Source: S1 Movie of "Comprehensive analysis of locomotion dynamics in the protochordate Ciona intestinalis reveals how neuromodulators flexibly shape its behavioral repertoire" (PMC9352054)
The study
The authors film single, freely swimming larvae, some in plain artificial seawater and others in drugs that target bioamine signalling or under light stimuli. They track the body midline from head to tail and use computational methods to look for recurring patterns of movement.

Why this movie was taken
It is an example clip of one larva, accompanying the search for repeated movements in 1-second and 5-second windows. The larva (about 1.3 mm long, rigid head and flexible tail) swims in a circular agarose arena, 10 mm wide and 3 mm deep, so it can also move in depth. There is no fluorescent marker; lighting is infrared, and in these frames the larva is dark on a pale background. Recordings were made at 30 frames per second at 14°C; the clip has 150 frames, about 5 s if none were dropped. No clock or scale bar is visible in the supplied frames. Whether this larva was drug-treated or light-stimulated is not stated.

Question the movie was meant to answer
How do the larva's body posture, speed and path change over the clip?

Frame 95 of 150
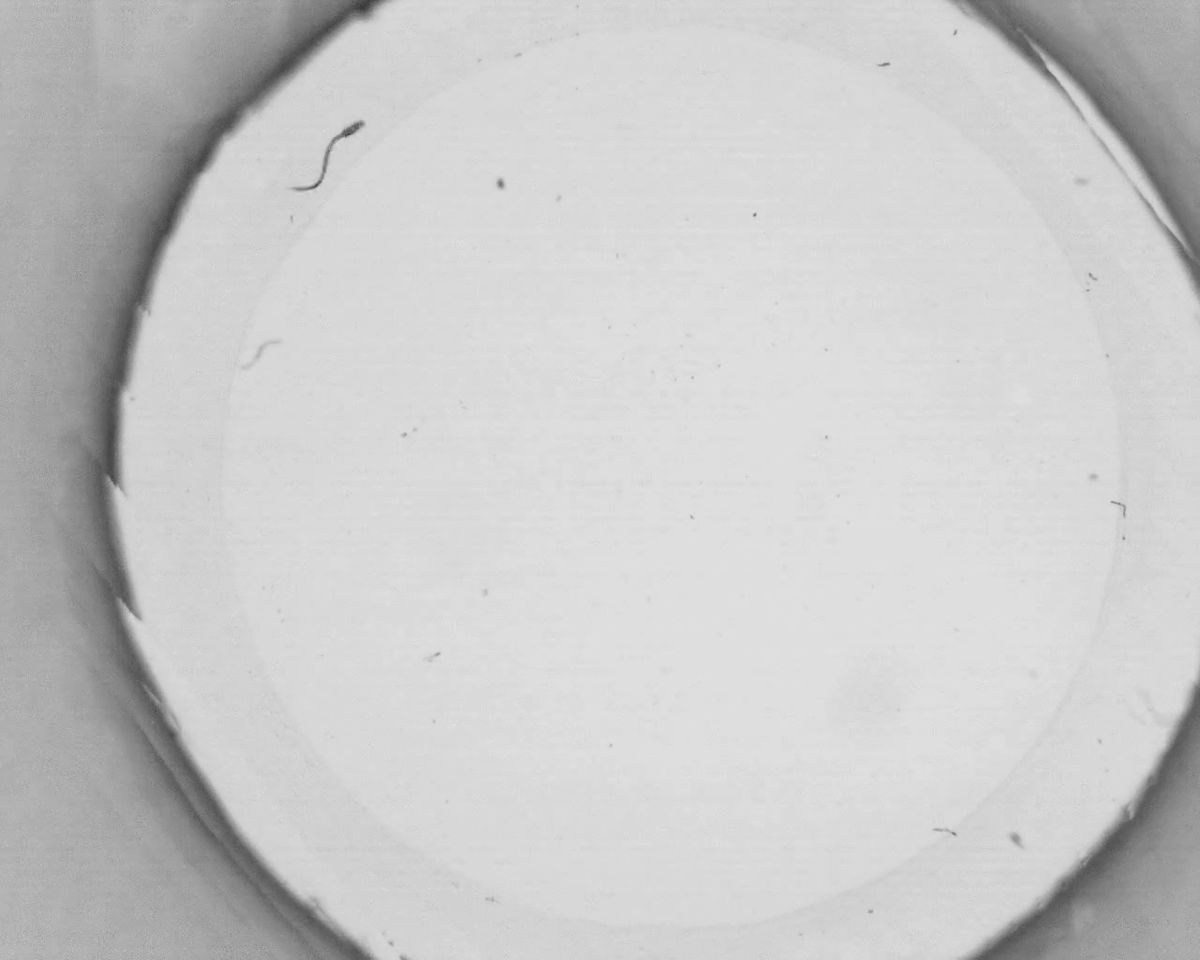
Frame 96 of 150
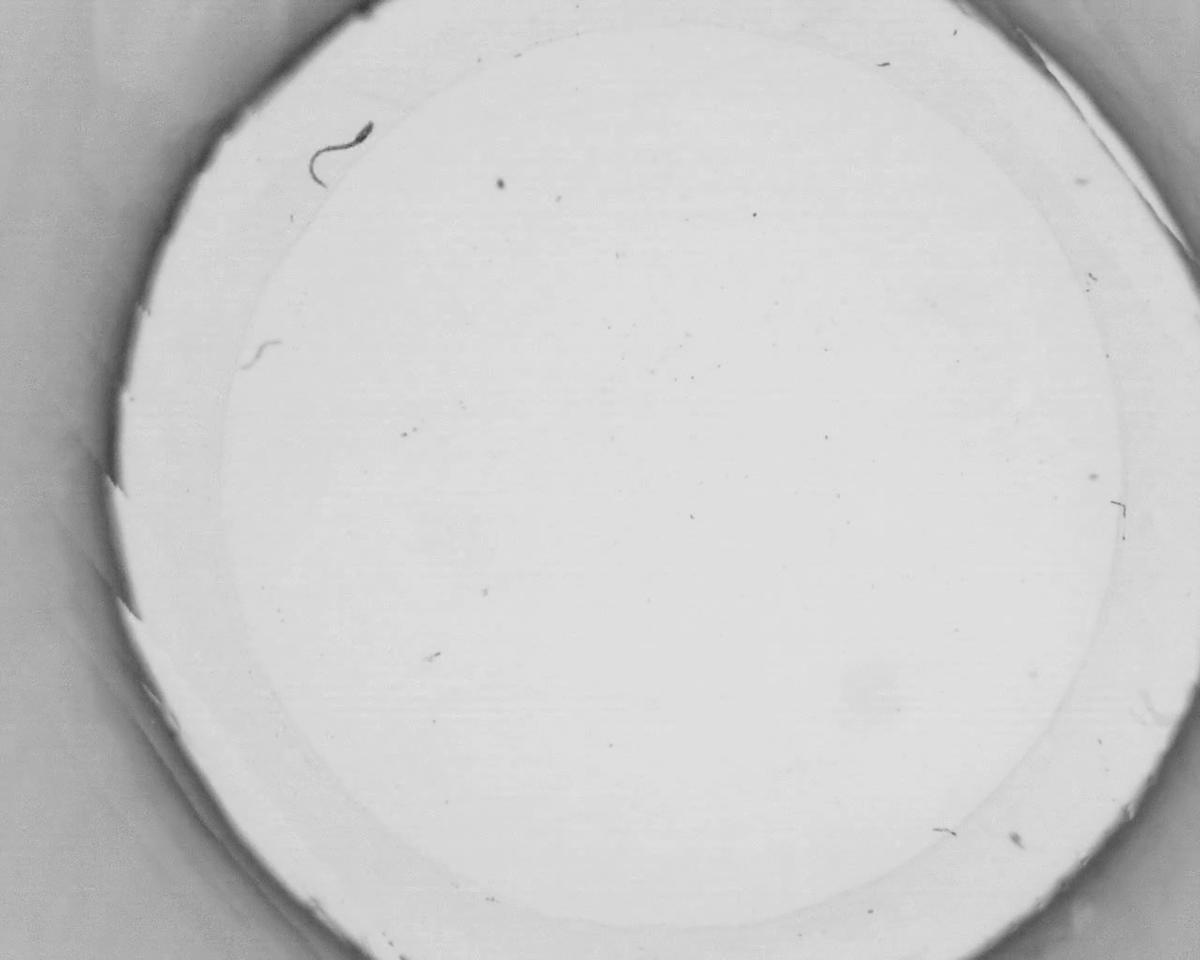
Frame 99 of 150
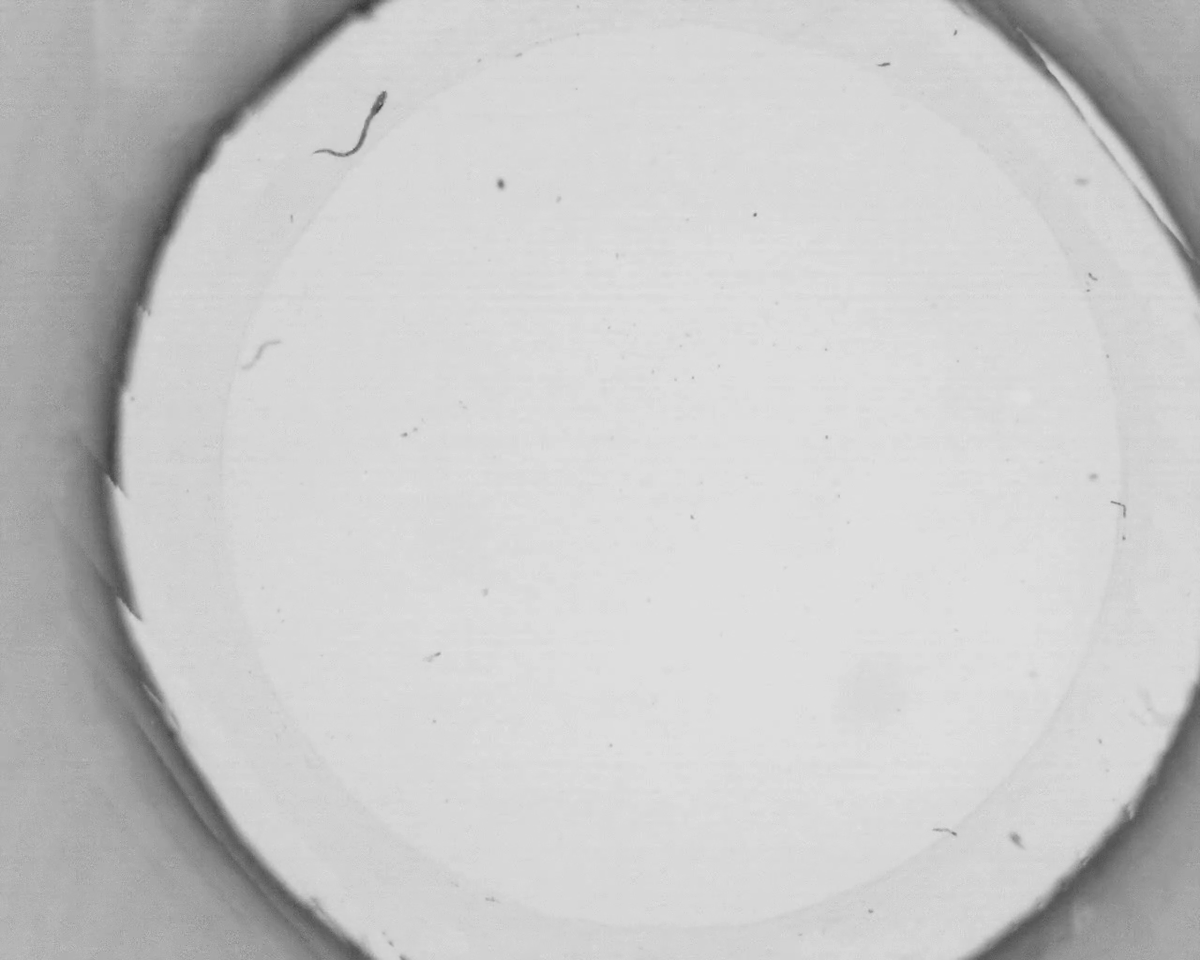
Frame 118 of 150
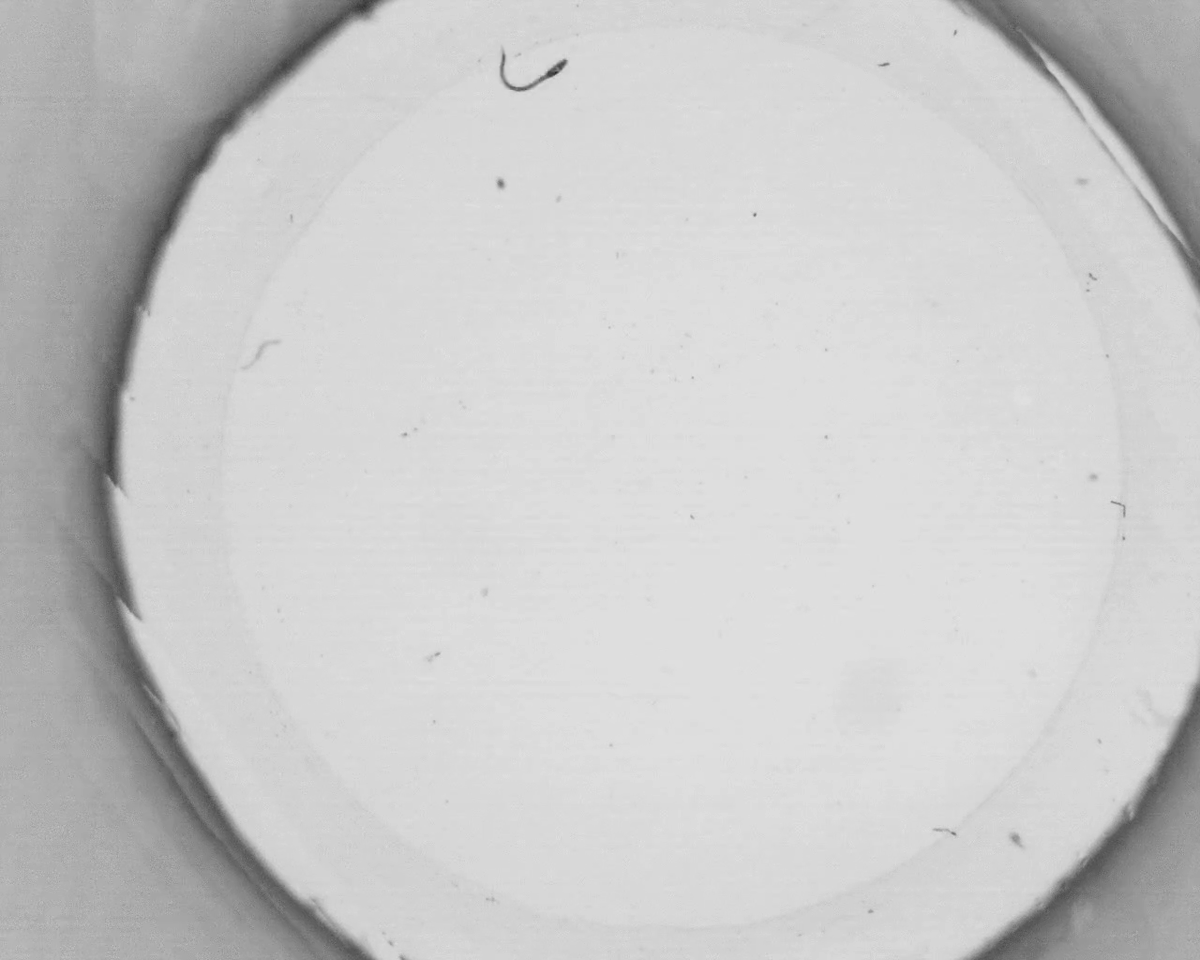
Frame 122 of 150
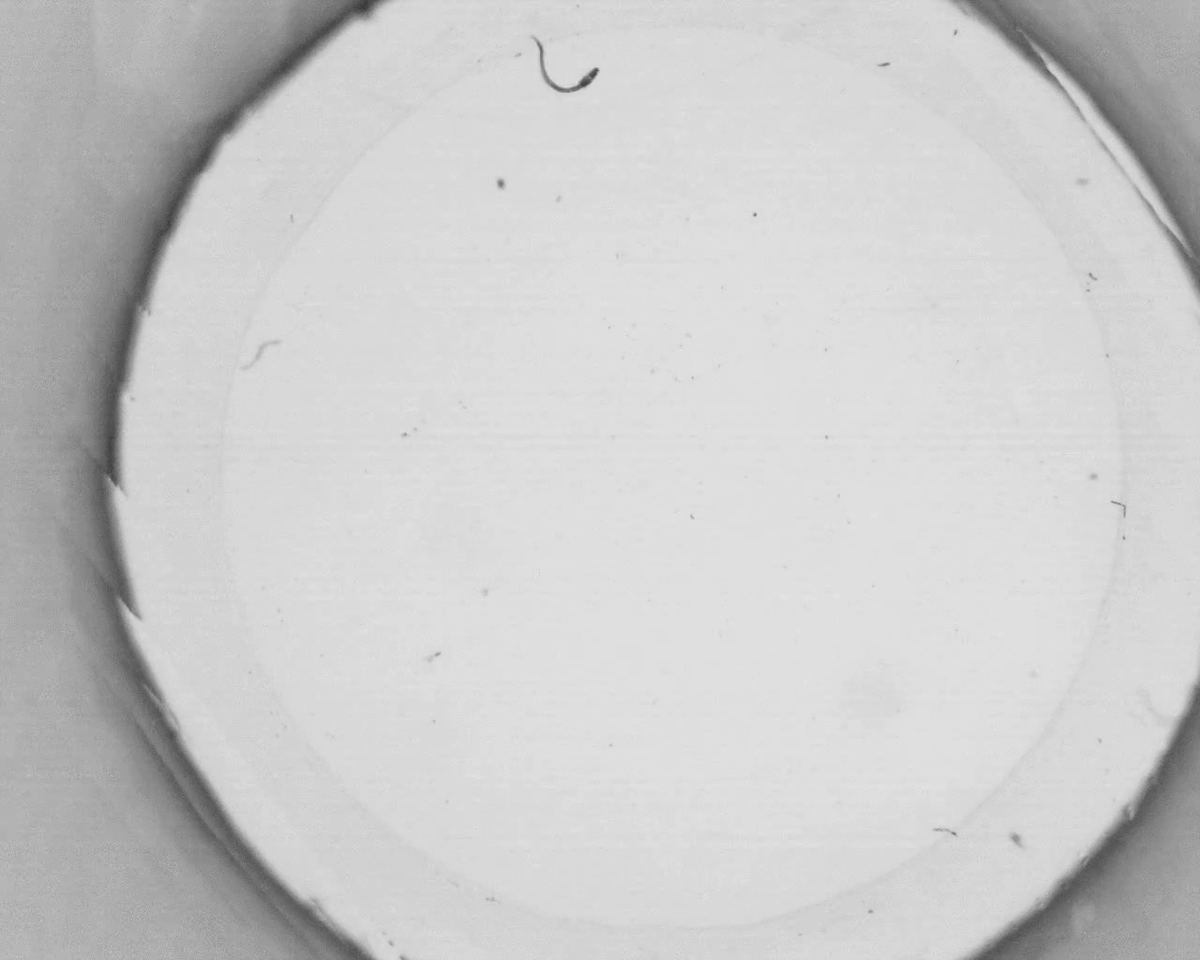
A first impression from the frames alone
Slow waxing and waning of head swing and bend position may be a strobe pattern close to the study's 1-second window. Seen: the tail reverses curvature at nearly every 33 ms frame. The position of the bend drifts slowly between every second frame. Head swing is wide near frames 118-123, small by frame 129 and wide again near frame 133, where the posture is close to a mirror image of frame 123. Inference: with an apparent beat of about 14 per second and sampling at 30 frames per second, each half-beat is caught almost once per frame. The recorded shapes then drift through the cycle about once per second, with a mirror repeat about twice per second. A posture-based motif search in 1-second windows could pick up this sampling drift as if it were a neural manoeuvre. Small differences in beat rate between larvae or drugs would change the apparent motif length.

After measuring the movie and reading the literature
Larva's slow wobble is mostly a camera strobe
In one filmed sea squirt larva, the head seems to swing widely and then narrowly about twice a second, but nearly all of this arises because the tail beats about 14 times a second and the camera takes 30 pictures a second, so each picture catches a slightly different part of the stroke.

The test that would settle this, filming at 200 or more frames per second and down-sampling, cannot be run here. What follows rests on one bout of one larva, with a second larva that agrees only in part.

From frame 67 the larva's tail bends to opposite sides in almost every successive picture: 75 of 81 steps in frames 69-150. Followed on every second picture, the bend creeps towards the head. Head swing is wide at frames 118-123, nearly nil at 128-129, wide at 132-133 and nil again at 141-143; frame 133 mirrors frame 123 (r = -0.82). The observation is confirmed.

Two shape modes describe the tail wave, so stroke phase can be read from a single picture. Phase advances just under half a stroke per frame, which means 14.0 Hz if the wave runs from head to tail, slipping one cycle per second against the camera. A fixed swing amplitude with changing phase explains 92% of head-swing variance (time-shifted controls at most 80%) and 93-96% within each third. It places all 5 of 5 narrow points within three frames, and the tail wave is not weak at those moments. Out of sample the fit is lower, 79-82%, and with the rear tail alone 57-67%. A strobe pattern is still much the best account of this clip.

The second larva limits the claim. It too reverses in 92 of 100 steps and drifts slowly, and its drift changes direction, as a beat crossing 15 Hz would give. But its head swing truly shrinks from about 45 to 5 degrees, and phase explains only 54% overall. So real and apparent changes of swing coexist.

The idea that the strobe makes false 1-second motifs is not shown. The authors averaged curvature over 10 frames first, leaving about 9% of a 14 Hz signal; a remnant survives, and its effect on their motifs is untested.

The wavelet map may be more exposed, since it uses 1-30 Hz on 30 fps data. Paired bands in Fig 5B resemble those of a simulated tone sampled at 30 fps, but a real second harmonic fits about as well.

My blur-based rate was 6.6 Hz, not 14, so it only argues against very fast beats; published Ciona rates of 12-14 Hz fit better (PMC2822779). The physics is known (PMC4448827). What is new is one worked example and a caution.

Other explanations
A. Real 1-2 Hz modulation of head swing as main cause in S1, about 5%. Against: wave amplitude is not low at 5 of 5 narrow points. For: real amplitude change clearly occurs in S2, on a slower scale (45 to 5 deg over ~3 s), so larvae can do this.
B. Beat just above 15 Hz with a tail-to-head wave, about 2%. Gives identical samples and would still be a strobe pattern. Against: the larva swims head first.
C. Higher alias near 44 Hz, about 2%; also still a strobe pattern. Against: at the stated 3.9 ms exposure the fastest tail points should widen by ~14 px2 but widen by 0.5 (S1 only). This blur test gives 6.6 Hz, not 14, so it does not confirm 14 Hz. Published Ciona beats are mostly 12-14 Hz.
D. Uneven or dropped frames, about 2%. No identical neighbours, slip near linear over 81 frames; single dropped frames cannot be fully excluded.
E. Rolling or depth changes, minor. Midline length stays ~95-105 px in S1.

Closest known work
Nearest: PMC4448827 (opened, passages), theory of beating just below half the sampling rate. Same mechanism; no animal data.
PMC2822779 (opened, passages): Ciona beat 12.2 +/- 1.0 Hz in intact tethered larvae, 13.7-14.2 Hz in morpholino groups, 14 Hz with picrotoxin, 24 Hz in headless larvae with 100 uM glutamate. Same beat range, and drugs can shift it; no sampling issue.
PMC9880257 (opened, passages): Ciona swimming filmed at 200-400 fps, ~10 Hz in later phases; no 30 fps comparison.
PMC6382837 (opened, passages): earlier Ciona tracking removed head undulation from speed with a 1 Hz filter; not strobing of posture.
Left as new: only the demonstration, in one clip, that this known effect produces the apparent slow head-swing rhythm of a Ciona larva at 30 fps. My searches found no paper saying so; they match titles and abstracts only.

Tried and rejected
- Red-dot tracking in S3: lost in most frames; no conclusion.
- Beat rate from motion blur: synthetic blur recovered at ~90% for shifts of 4 px or more, but the S1 fit (6.6 Hz) disagrees with 14 Hz; used only against ~44 Hz. The script stopped before S2.
- S2 as a full replication: rejected after segment and out-of-sample tests. Its drift reversal (fits 16.7, 15.1, 16.1, then 14.3 Hz) includes a disturbed stretch at frames 128-131, and phase is less secure where amplitude is low.
- Matrix-profile simulation: my own code; the 'under 8' test passed for noise too, so it says nothing. In real S1 and S2 the smoothed matches were poor (median 5.3 and 6.5), near or worse than the noise-only 5.7, though these clips are far shorter than the simulation.
- Wavelet row on S1: peak 1.5 Hz against 2 Hz predicted.

